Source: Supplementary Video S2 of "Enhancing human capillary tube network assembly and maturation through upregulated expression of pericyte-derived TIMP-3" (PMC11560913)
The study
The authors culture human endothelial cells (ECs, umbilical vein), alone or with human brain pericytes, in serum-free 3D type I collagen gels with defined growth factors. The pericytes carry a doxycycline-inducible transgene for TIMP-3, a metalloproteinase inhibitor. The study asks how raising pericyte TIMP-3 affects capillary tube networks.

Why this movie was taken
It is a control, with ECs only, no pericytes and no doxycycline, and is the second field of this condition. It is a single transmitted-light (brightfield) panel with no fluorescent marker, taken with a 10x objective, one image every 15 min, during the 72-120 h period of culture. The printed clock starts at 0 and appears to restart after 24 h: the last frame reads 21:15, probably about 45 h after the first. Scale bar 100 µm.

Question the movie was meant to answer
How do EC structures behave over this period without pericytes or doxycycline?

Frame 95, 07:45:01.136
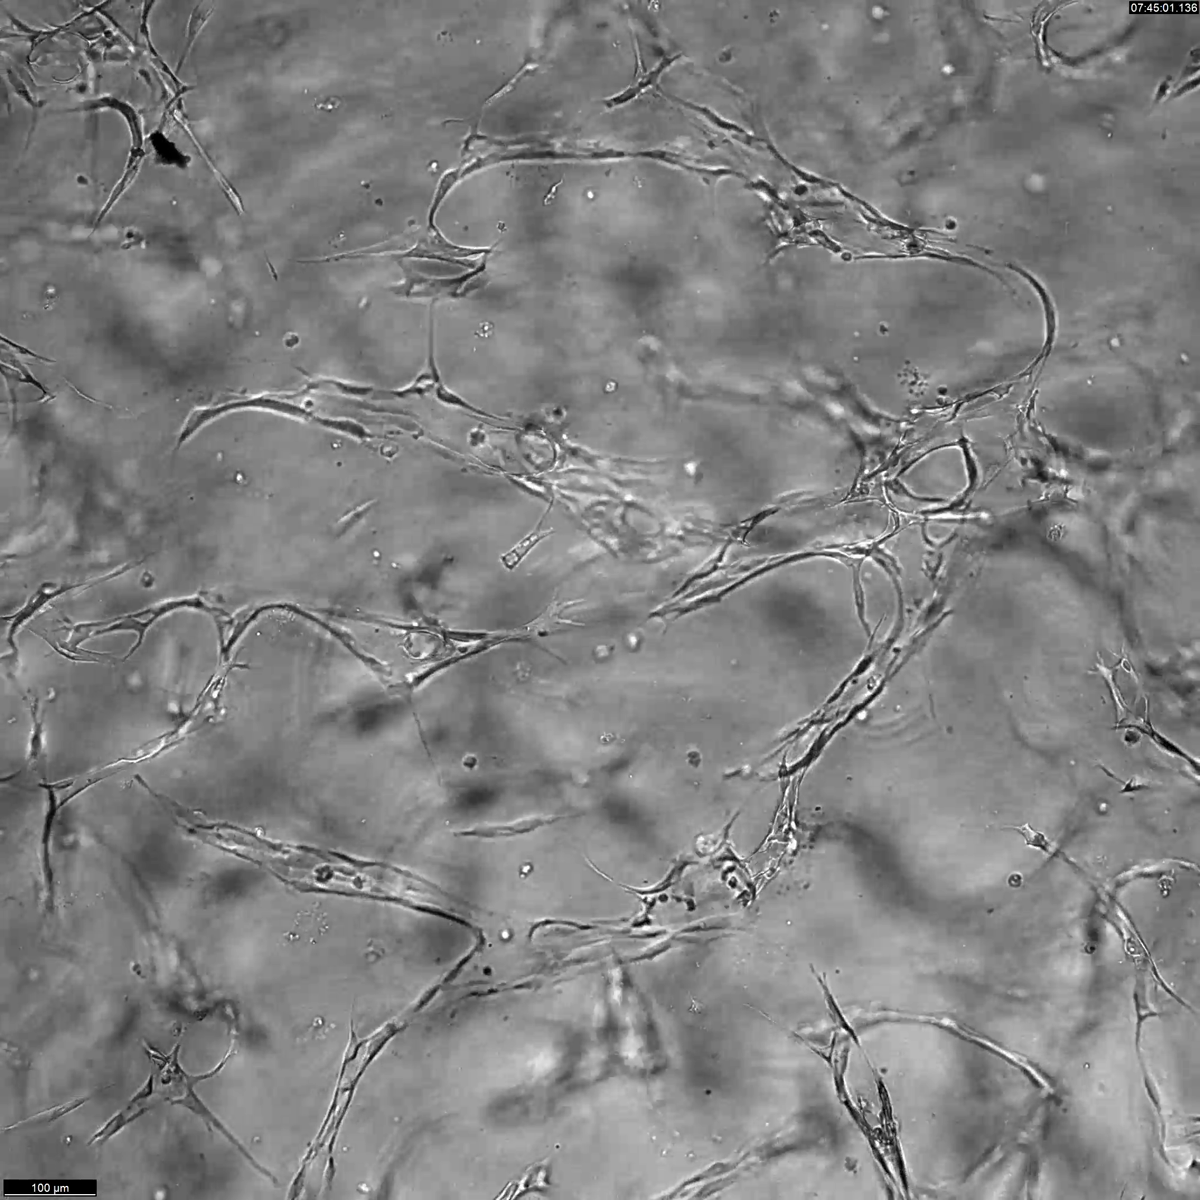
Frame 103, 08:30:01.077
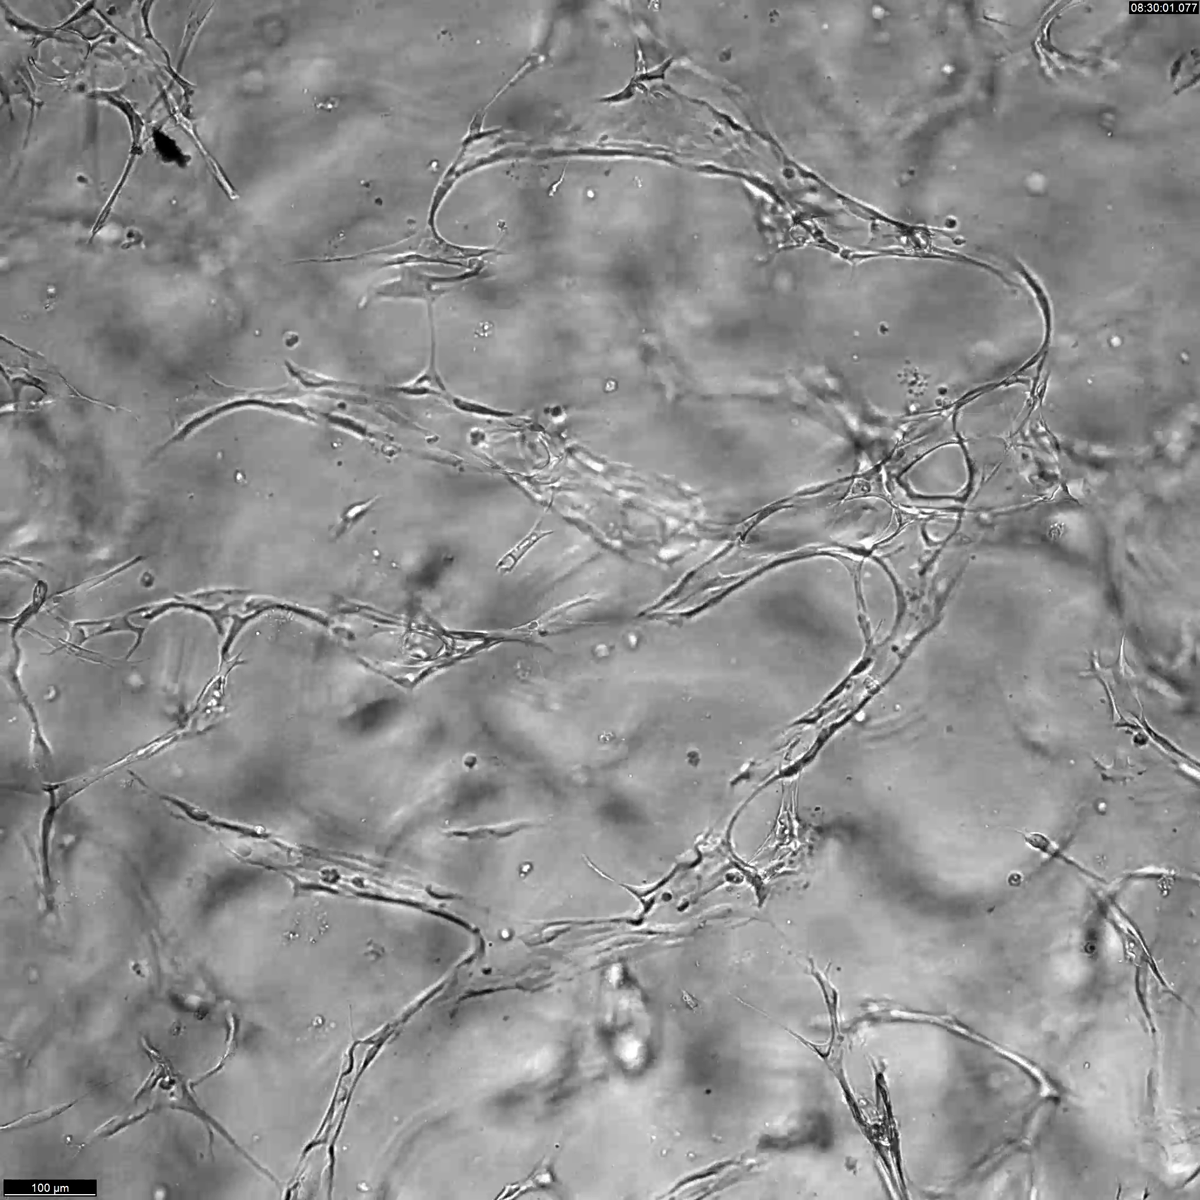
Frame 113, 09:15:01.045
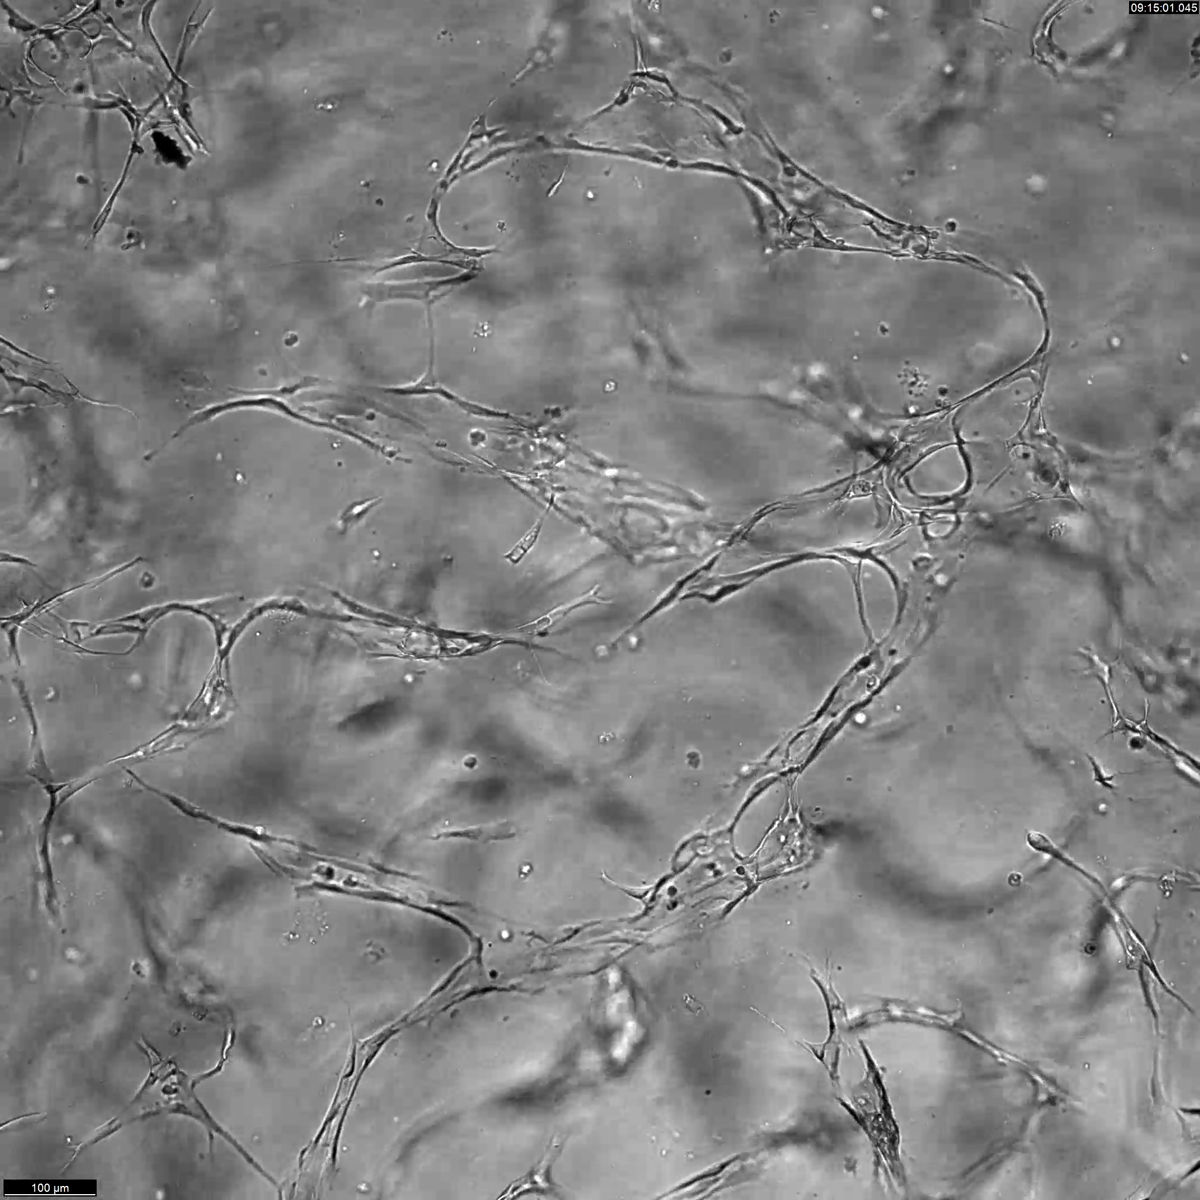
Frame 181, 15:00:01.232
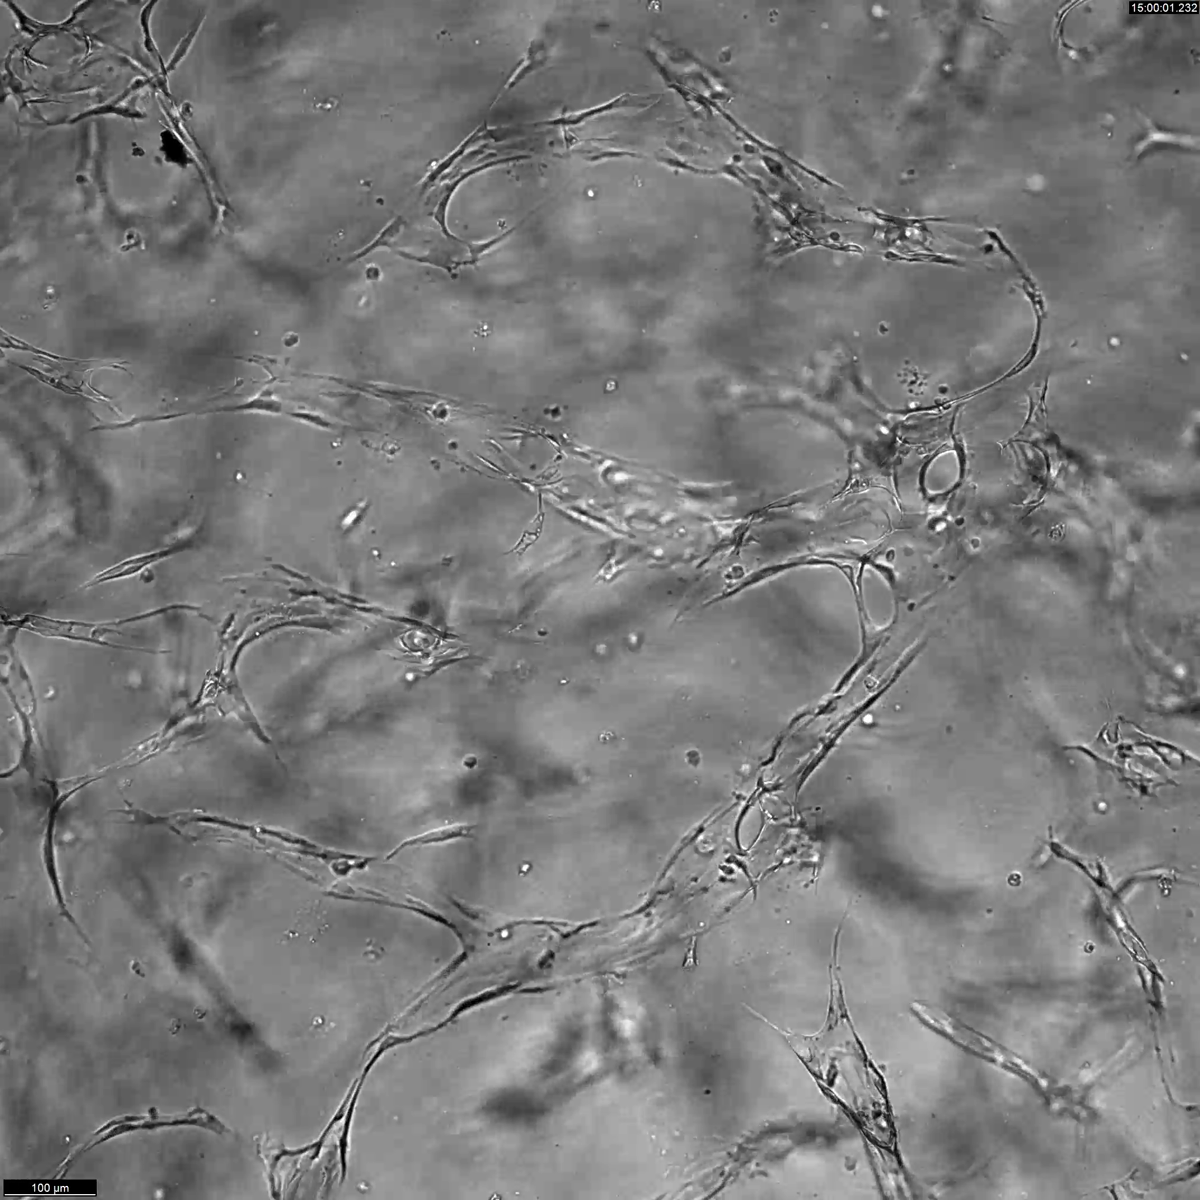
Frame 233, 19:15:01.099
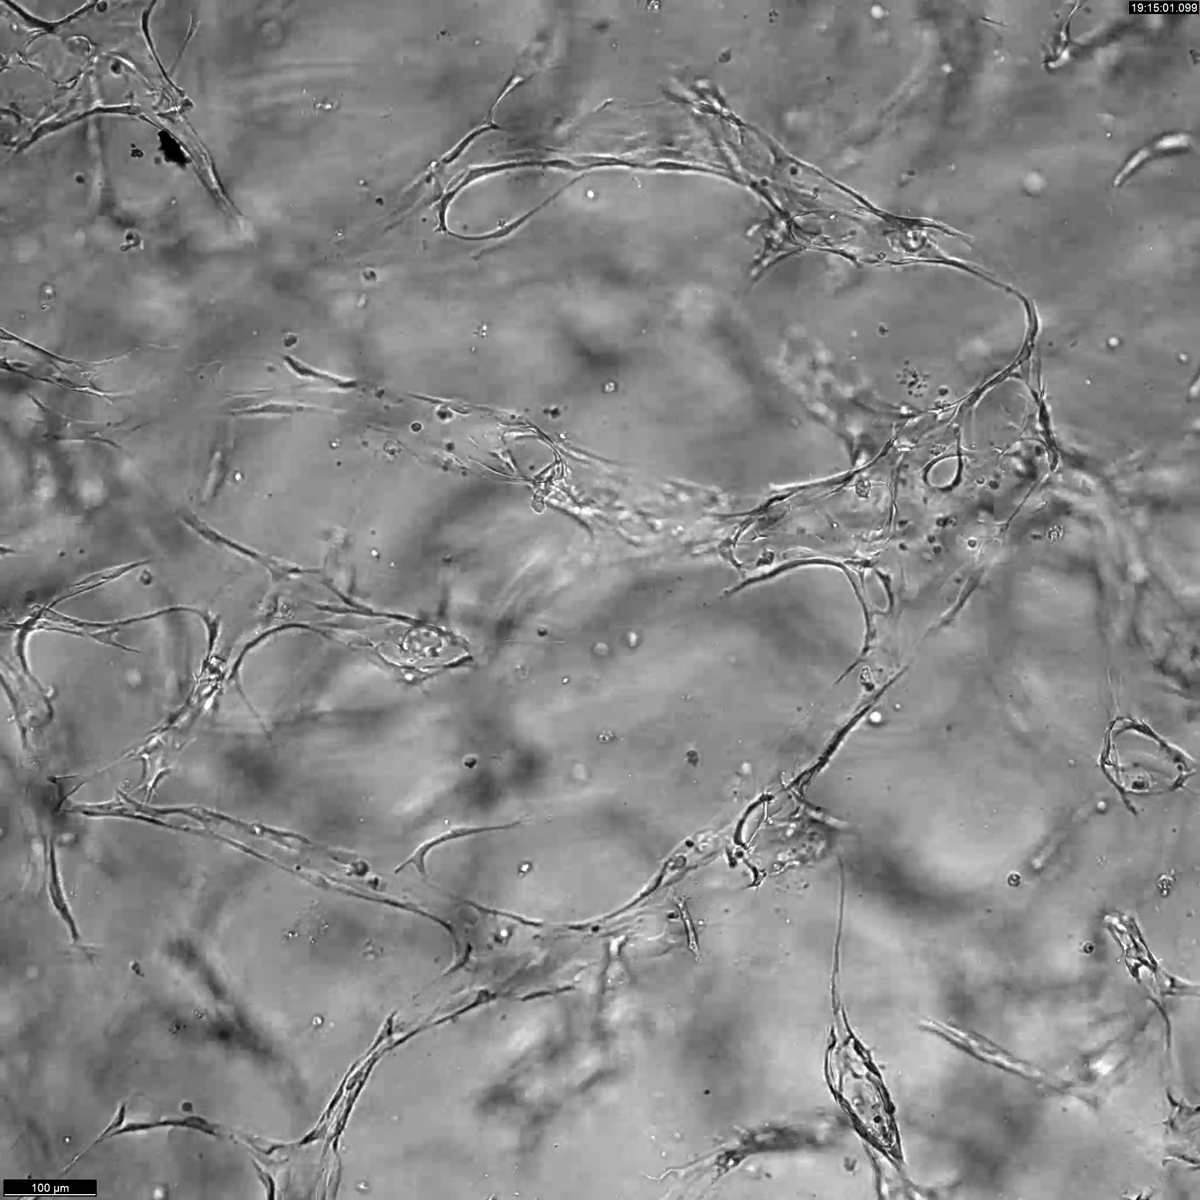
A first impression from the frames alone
The left arch disappears and is later redrawn along nearly its old curve. Seen: the left arch has a distinct C-shape early on, breaks down around frames 63-95, and is essentially absent for much of the first day. From about frames 296-327 a process grows down and thickens into an arc whose left edge and span nearly match the arch at about frame 47. This is a second case, besides the diagonal route, of cells returning to an abandoned path. Known from the cited work: cells can migrate in tunnels already cut without further MT1-MMP activity. Inference: the matrix may keep a spatial memory for most of a day, so a lost link need not be lost vessel territory.

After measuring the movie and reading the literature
A lost vessel arch reforms beside its old line
In one movie, one curved strand of blood-vessel cells breaks, leaves no visible trace for several hours, and is replaced by a similar curve that first crosses the old position and then settles about 24 micrometres to one side, so the movie does not show that cells retrace an old path.

No test of the matrix itself is possible: the movie has no collagen label, z-stack, basement-membrane stain or protease block. What follows concerns one arch in one field of endothelial cells cultured alone.

The first reader saw a C-shaped strand vanish and later return along nearly the same curve, and suggested that the gel remembers where vessels were. The loss is real. The arch thins, breaks at frames 84-90 (about 7 h), and its upper stump pulls back with a tapered tip. Two fixed specks move at most about 2 px and one stays sharp, so drift and loss of focus are unlikely. Averaged over frames 92-206, no line remains; a weak broad dip over frames 92-140 leaves room for a faint remnant.

The return differs from the description. A strand advances up and left from the lower right from frames 175-188, sends a thin thread towards the upper strand by 242-260, fades to a hair, then thickens at 300-330. At frame 242 the thread is nearly straight and crosses the old line, with 2 of 7 sampled rows within 10 px. At frame 290 its upper half briefly coincides with it (3 of 7 rows), which favours the reader. At frame 350 none of 8 rows does; the arch lies 24 µm inside, with the same shape to 3.8 px, and keeps drifting. The earlier arch drifted the same way.

Random placement of the old outline matches the later network as closely in about 4-6% of trials, weak for an example chosen by eye. In 0 of 4 endothelial-only movies were lost places reoccupied more than places 11-33 µm away, though planted exact returns were detected. Against this, Video 4 exceeds a far-shift null, and both pericyte movies exceed both nulls. The largest patches viewed there were not clear returns (Video 7, 0 of 3; Video 5, 0 of 5); smaller ones were not checked.

The best reading, at about 65%, is ordinary break-and-replace remodelling; tension as the shaping force is inferred. Loose guidance by a wide old tunnel, about 25%, remains open: endothelial-only tubes average about 36 µm, and the laboratory's review describes such tunnels (PMC9441561). A basement-membrane sleeve is unlikely on the authors' statement, although no endothelial-only matrix stain is shown. The source figures that show this condition are endpoints, and the text read does not mention the event. What is left as new is one timed example of a known kind.

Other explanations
1. Loose guidance by a persistent space about one tube wide (vascular guidance tunnel): about 25%. For: the source laboratory's review (PMC9441561) says tunnels allow MT1-MMP-independent migration and remodelling; EC-only tubes average about 36 µm, so a 24 µm offset could fall inside one former tube; new strands are commoner within about 30 µm of old ones than far off. Against: a drifting network gives the same closeness; no clear ghost in the gap. Untested here.
2. Exact memory of the old line: about 4%. For: transient coincidence of the upper half (3 of 7 rows, frame 290). Against: 0 of 8 rows at frame 350 and no field-wide excess over nearby places in 0 of 4 EC-only movies.
3. The arch left focus and returned: about 4%. Against: in-focus tapered break, a sharp fixed speck and a visible advancing thread. There is no z-stack, and a weak dip at frames 92-140 remains.
4. Basement-membrane sleeve: about 2%. The paper states EC-only cultures deposit none; the matrix panels of Fig 5C are co-cultures only, so no EC-only stain is shown.

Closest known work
Nearest opened: PMC9441561 (tunnel passages), a review from the same laboratory citing Stratman 2009b: MT1-MMP makes tunnels, after which ECs migrate and remodel without it. Same kind of culture; it gives no case of one link lost and redrawn in the passages read. Left as new: only this single timed event, with its offset.
PMC6863948 (passages opened): in cornea, regrowth came from persistent vessels and not from abandoned basement-membrane sleeves; it cites Mancuso and colleagues for reuse in tumours. Same question in vivo; differs in pericytes, basement membrane and 30 days of inhibition.
PMC11560913 (source, partly read): same movie, event not described.
PMC3655287 (abstract only): disconnected endothelial segments in rat mesentery regression and regrowth.
PMC8484481 (abstract only): collagen fibres guide capillary regrowth in zebrafish fin.
The primary Stratman 2009 and Mancuso papers were not found by search and not opened.

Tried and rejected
Row-wise best path jumped to a fixed speck or other line in thin-thread frames, so positions there come from kymographs, windowed traces and overlays. The ridge mask missed the thin thread, so arc-to-strand distances at frames 242-296 are not evidence.
Far-shift null: confounded by clustering. Video 4 passes it (p 0.003 a check, 0.017 a check, 0.010) but not the local null (p 0.49; strict 0.23).
Videos 5 and 7 exceed the local null (0.112 versus 0.081, p 0.007; 0.191 versus 0.072, p below 0.01), also under a stricter gap test (p 0.020 and below 0.01). The three largest Video 7 patches were tubes still present at every time point viewed. The five largest in Video 5 lay in crowded, changing regions with no clear redrawn strand. Smaller patches were not inspected, so this excess is not fully explained; it is not used as evidence of reuse.

